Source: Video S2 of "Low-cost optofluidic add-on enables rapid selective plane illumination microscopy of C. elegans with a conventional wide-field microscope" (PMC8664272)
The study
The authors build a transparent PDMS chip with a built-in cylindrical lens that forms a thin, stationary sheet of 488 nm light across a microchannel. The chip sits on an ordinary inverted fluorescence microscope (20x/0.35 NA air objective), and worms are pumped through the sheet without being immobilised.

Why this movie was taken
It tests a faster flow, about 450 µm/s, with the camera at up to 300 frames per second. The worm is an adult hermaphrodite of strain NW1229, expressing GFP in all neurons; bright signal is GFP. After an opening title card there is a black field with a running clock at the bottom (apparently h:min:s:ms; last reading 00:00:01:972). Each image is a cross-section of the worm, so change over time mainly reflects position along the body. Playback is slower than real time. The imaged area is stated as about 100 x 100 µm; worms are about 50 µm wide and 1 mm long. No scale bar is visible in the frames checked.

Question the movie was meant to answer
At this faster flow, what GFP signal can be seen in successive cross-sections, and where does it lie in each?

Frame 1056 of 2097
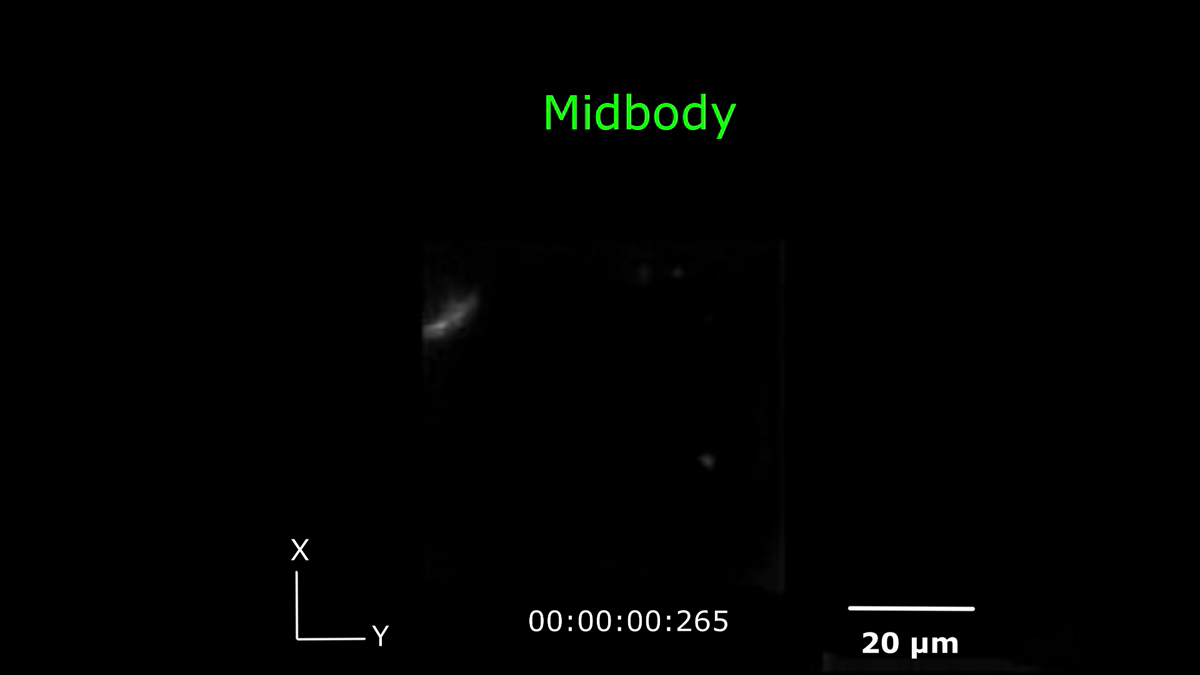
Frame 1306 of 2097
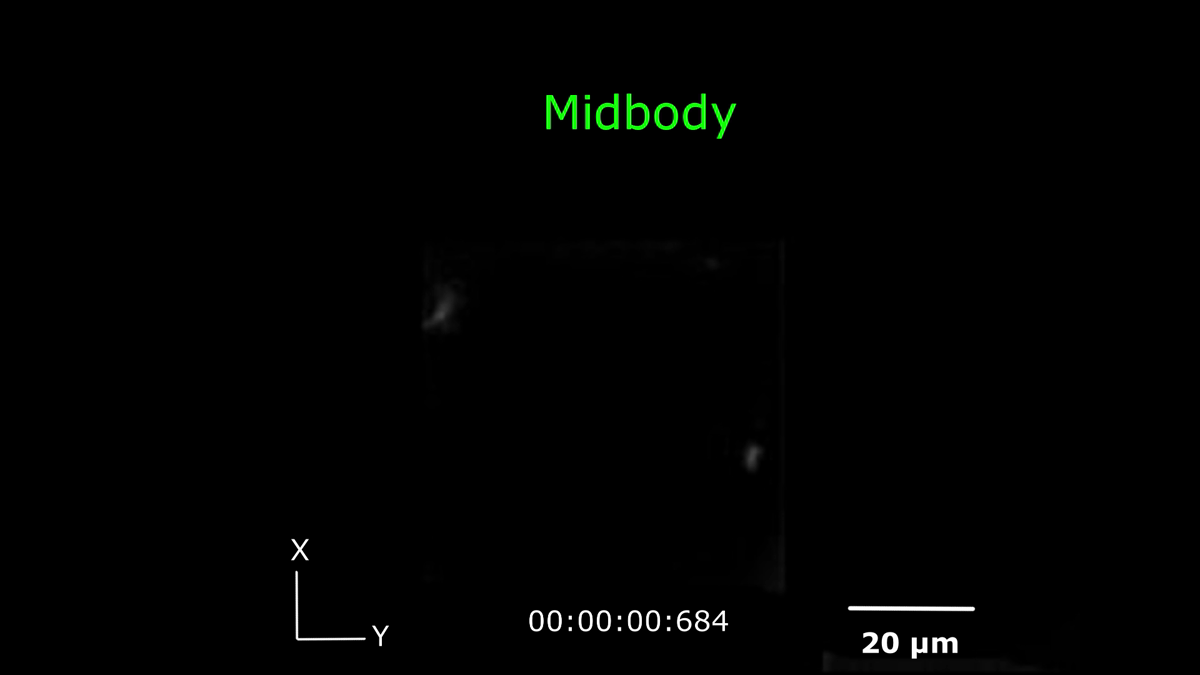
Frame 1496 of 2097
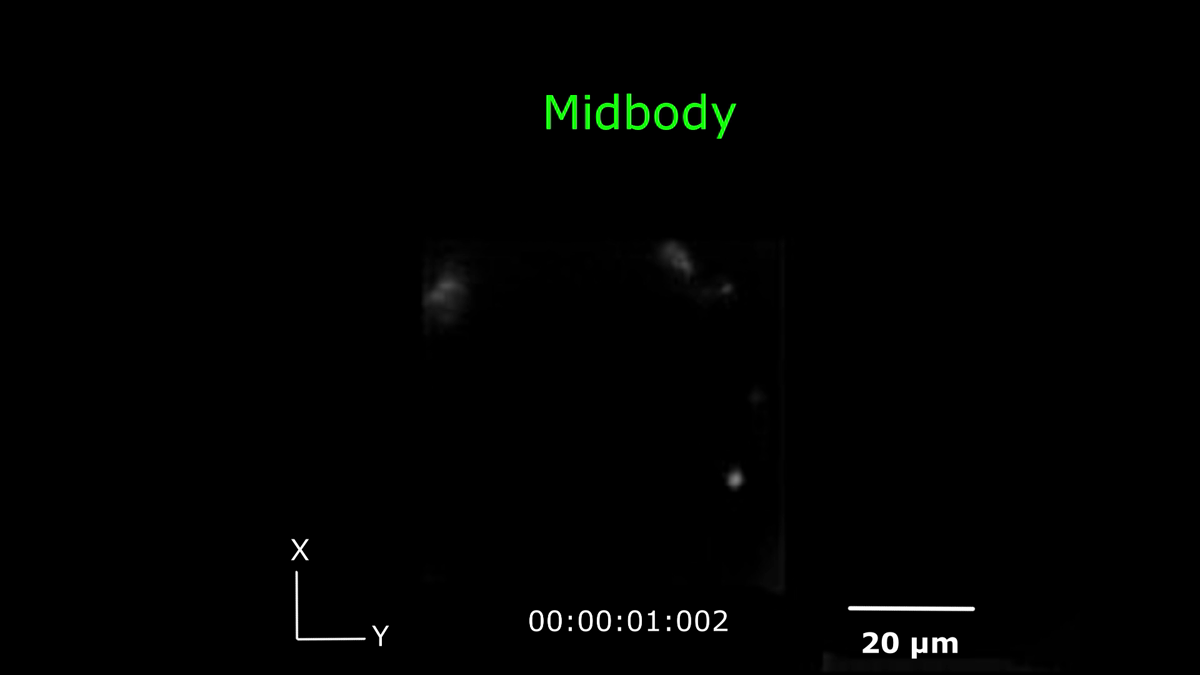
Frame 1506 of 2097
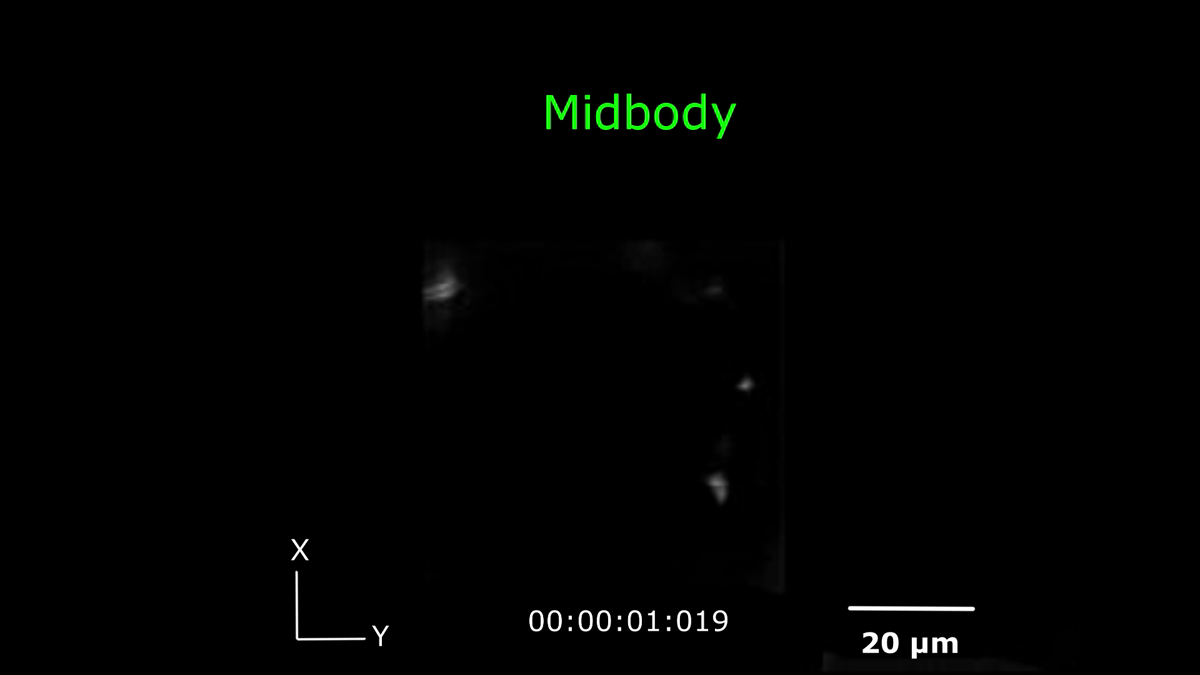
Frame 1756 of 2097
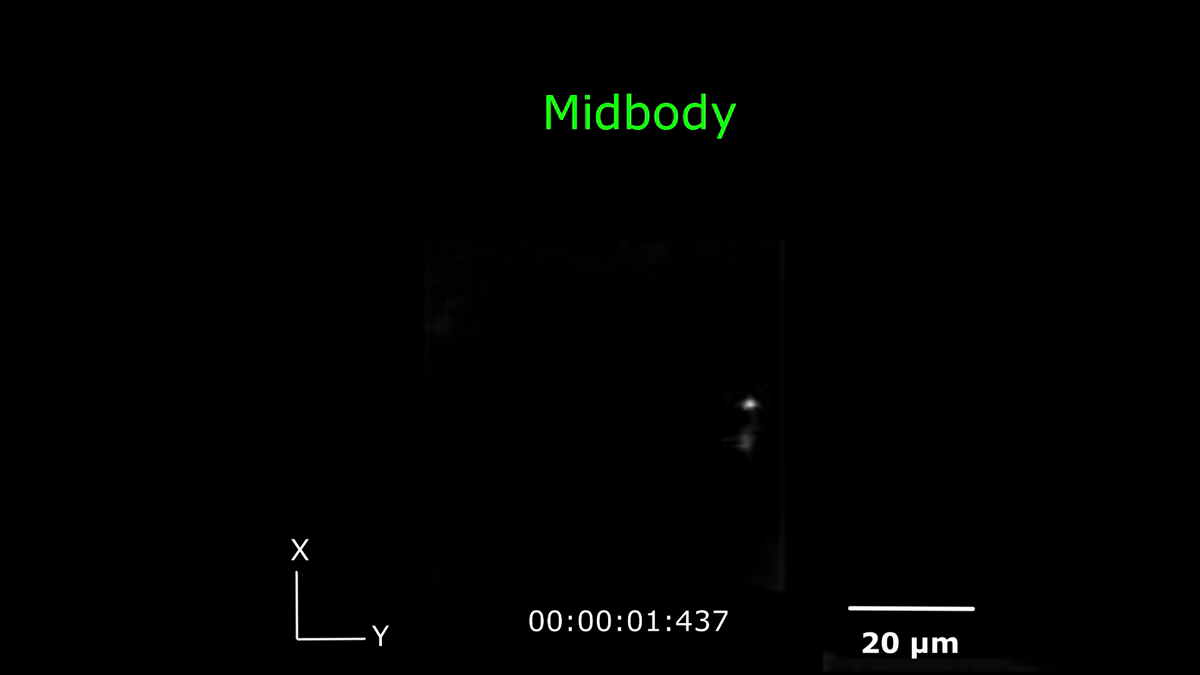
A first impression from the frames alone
A round lateral neuron with a process directed toward the compact cord; HSN is an alternative to CAN. Seen: a body about 5 µm across peaks at 985-993 ms, a curved process joins it to a neighbouring dot, and by 1,002 ms the body is fading. By 1,019 ms a second dot nearer the compact cord is bright and the cord is elongated, with faint signal between them. The labelled structures therefore step round the body wall from the soma toward the cord within roughly 15 µm of worm. Established knowledge: CAN processes run mainly along the body, whereas HSN lies near the vulva and sends a ventral process toward the ventral cord. Inference: the stepwise path and mid-body position make HSN a serious alternative to CAN. PDE or an unpaired lateral neuron also remains possible. The dots may be independent tracts, so continuity is unproven.

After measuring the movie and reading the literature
Probable egg-laying neuron beside the worm's vulva
In one worm, a bright nerve cell body on the flank, with a short process pointing toward the belly, appears about 25 µm before the belly nerve cord splits in two, probably around the vulva, so it is most likely the well-known egg-laying neuron HSN, although its partner on the other flank was not seen.

The cell's identity cannot be proved here. There is no HSN or CAN marker and no image of the vulva, and the one internal test available went against a paired neuron: no partner was found on the other flank. Everything below is one worm and one cell.

The worm passes tail first. The first reader was right that a lateral nerve cell appears near mid-body. It is bright in two consecutive distinct images, at 985 and 993 ms (peaks 215 and 178), about 85 degrees from the ventral direction. In one image, at 985 ms, a sharp arc runs ventrally to a neighbouring dot; it is weaker in three others.

The proposed stepwise path onward to the cord does not hold. Both 'steps' existed before the cell: one is a long lateral tract, the other a thin tract beside the cord. Nothing is detected between them in nine of nine images. Definite commissures elsewhere also disappear in that zone, so the gap is uninformative rather than disproof. The image at 1,010 ms brightens as a whole and was not used, although the thin tract stays bright afterwards.

Following both tracts gives a better landmark. Cord and thin tract open widely once: all 9 of 179 mid-body images with a separation above 80 px fall within frames 1497-1537, with the maximum, about 27 µm by the scale bar, at 1,044 ms. Smaller separations occur further forward. The opening lies half-way along the body, as expected where the cord passes around the vulva, but the vulva itself is inferred. The slower movie S1 shows an opening at mid-body too, labelled only 'Midbody neurons', and Fig. 5e has an unlabelled widening.

The cell lies about 25 µm tailward of the widest point. HSN bodies are described slightly posterior to the vulva, with an axon to the ventral cord that then rises beside the vulva (PMC8595726). I put HSN at about 65% and CAN at about 18%, because the arc ends on an existing longitudinal tract. In S1 a dim lateral spot appears tailward of the split in two clear images, without a process: weak support at best.

A mirror pair at frame 1881 shows that the opposite flank can be imaged. Only some 230 of about 600 recorded images are displayed, so a partner may have been skipped; that excuse would serve CAN equally. Size is uncertain: about 3 µm by the bar, 5-6 µm by the stated field.

The source passages found name neither HSN nor the vulva. The anatomy is already known; this adds an annotation to a methods movie, not a discovery.

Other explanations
CAN, ~18%. For: lateral, mid-body, and the arc meets an existing longitudinal tract. Against: the soma is ~20 degrees dorsal of that tract and reaches it by a ventrally directed arc; the tract fades near the opening (a dim trace near y 281 may continue). It is also paired, so the missing partner counts equally against it.
PDE, PVD, PVM or SDQ, ~7%. Established knowledge places these well behind the vulva. Unpaired PVM or SDQL would explain the missing partner. A separate top-strip soma at frame 1325, ~145 µm further tailward, fits this group better.
Vulval cell, VC neuron or gut granule, ~6%. Lateral position and arc argue against; single-channel data cannot exclude autofluorescence.
Real soma with an overlapping commissure or blur instead of its own process, ~4%. Light from bright somata drifts obliquely after they pass, but at 985 ms the arc is sharp and one-sided.
Flash or compression alone: rejected for the soma (2 distinct bright images, structured flanks).

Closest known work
PMC8595726 (nearest; passages read): HSN bodies slightly posterior to the vulva; axon goes to the ventral cord, is redirected dorsally to a lateral position beside the vulva, then returns; it joins the cord behind and in front of the vulva. Same: position, ventrally directed process. Differs: HSN marker in side view, not cross-sections of one flowing pan-neuronal worm. Left as new: only the annotation of this movie.
PMC2916846 (passages read): HSN axon extends to the ventral cord, turns anteriorly, synapses with vulval muscles, VC4 and VC5. Study of timing.
PMC5142809 (passages read): VC4 and VC5 most closely flank the vulva; a possible source of extra light there.
PMC8664272 (source; passages and figures read): same movie, cell not named.

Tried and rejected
Continuous path soma - dot A - thin tract - cord: both dots precede the soma and the gap is empty in 9 of 9 images. Brightness at 1,010 ms as evidence: largest one-image rise. Mirror partner: 0 found; only low-side spot within the opening was (675,503) at 1525, near the cord. S1 at high gain: blacks are clipped, so faint somata there cannot be excluded. Whether the F25B3.3 promoter works in CAN: three searches gave no answer. First crop cut off the soma, redone in a check. My first scale (152 px per 20 µm, read from thumbnails) was wrong; the bar measures ~125 px and lengths are corrected here.

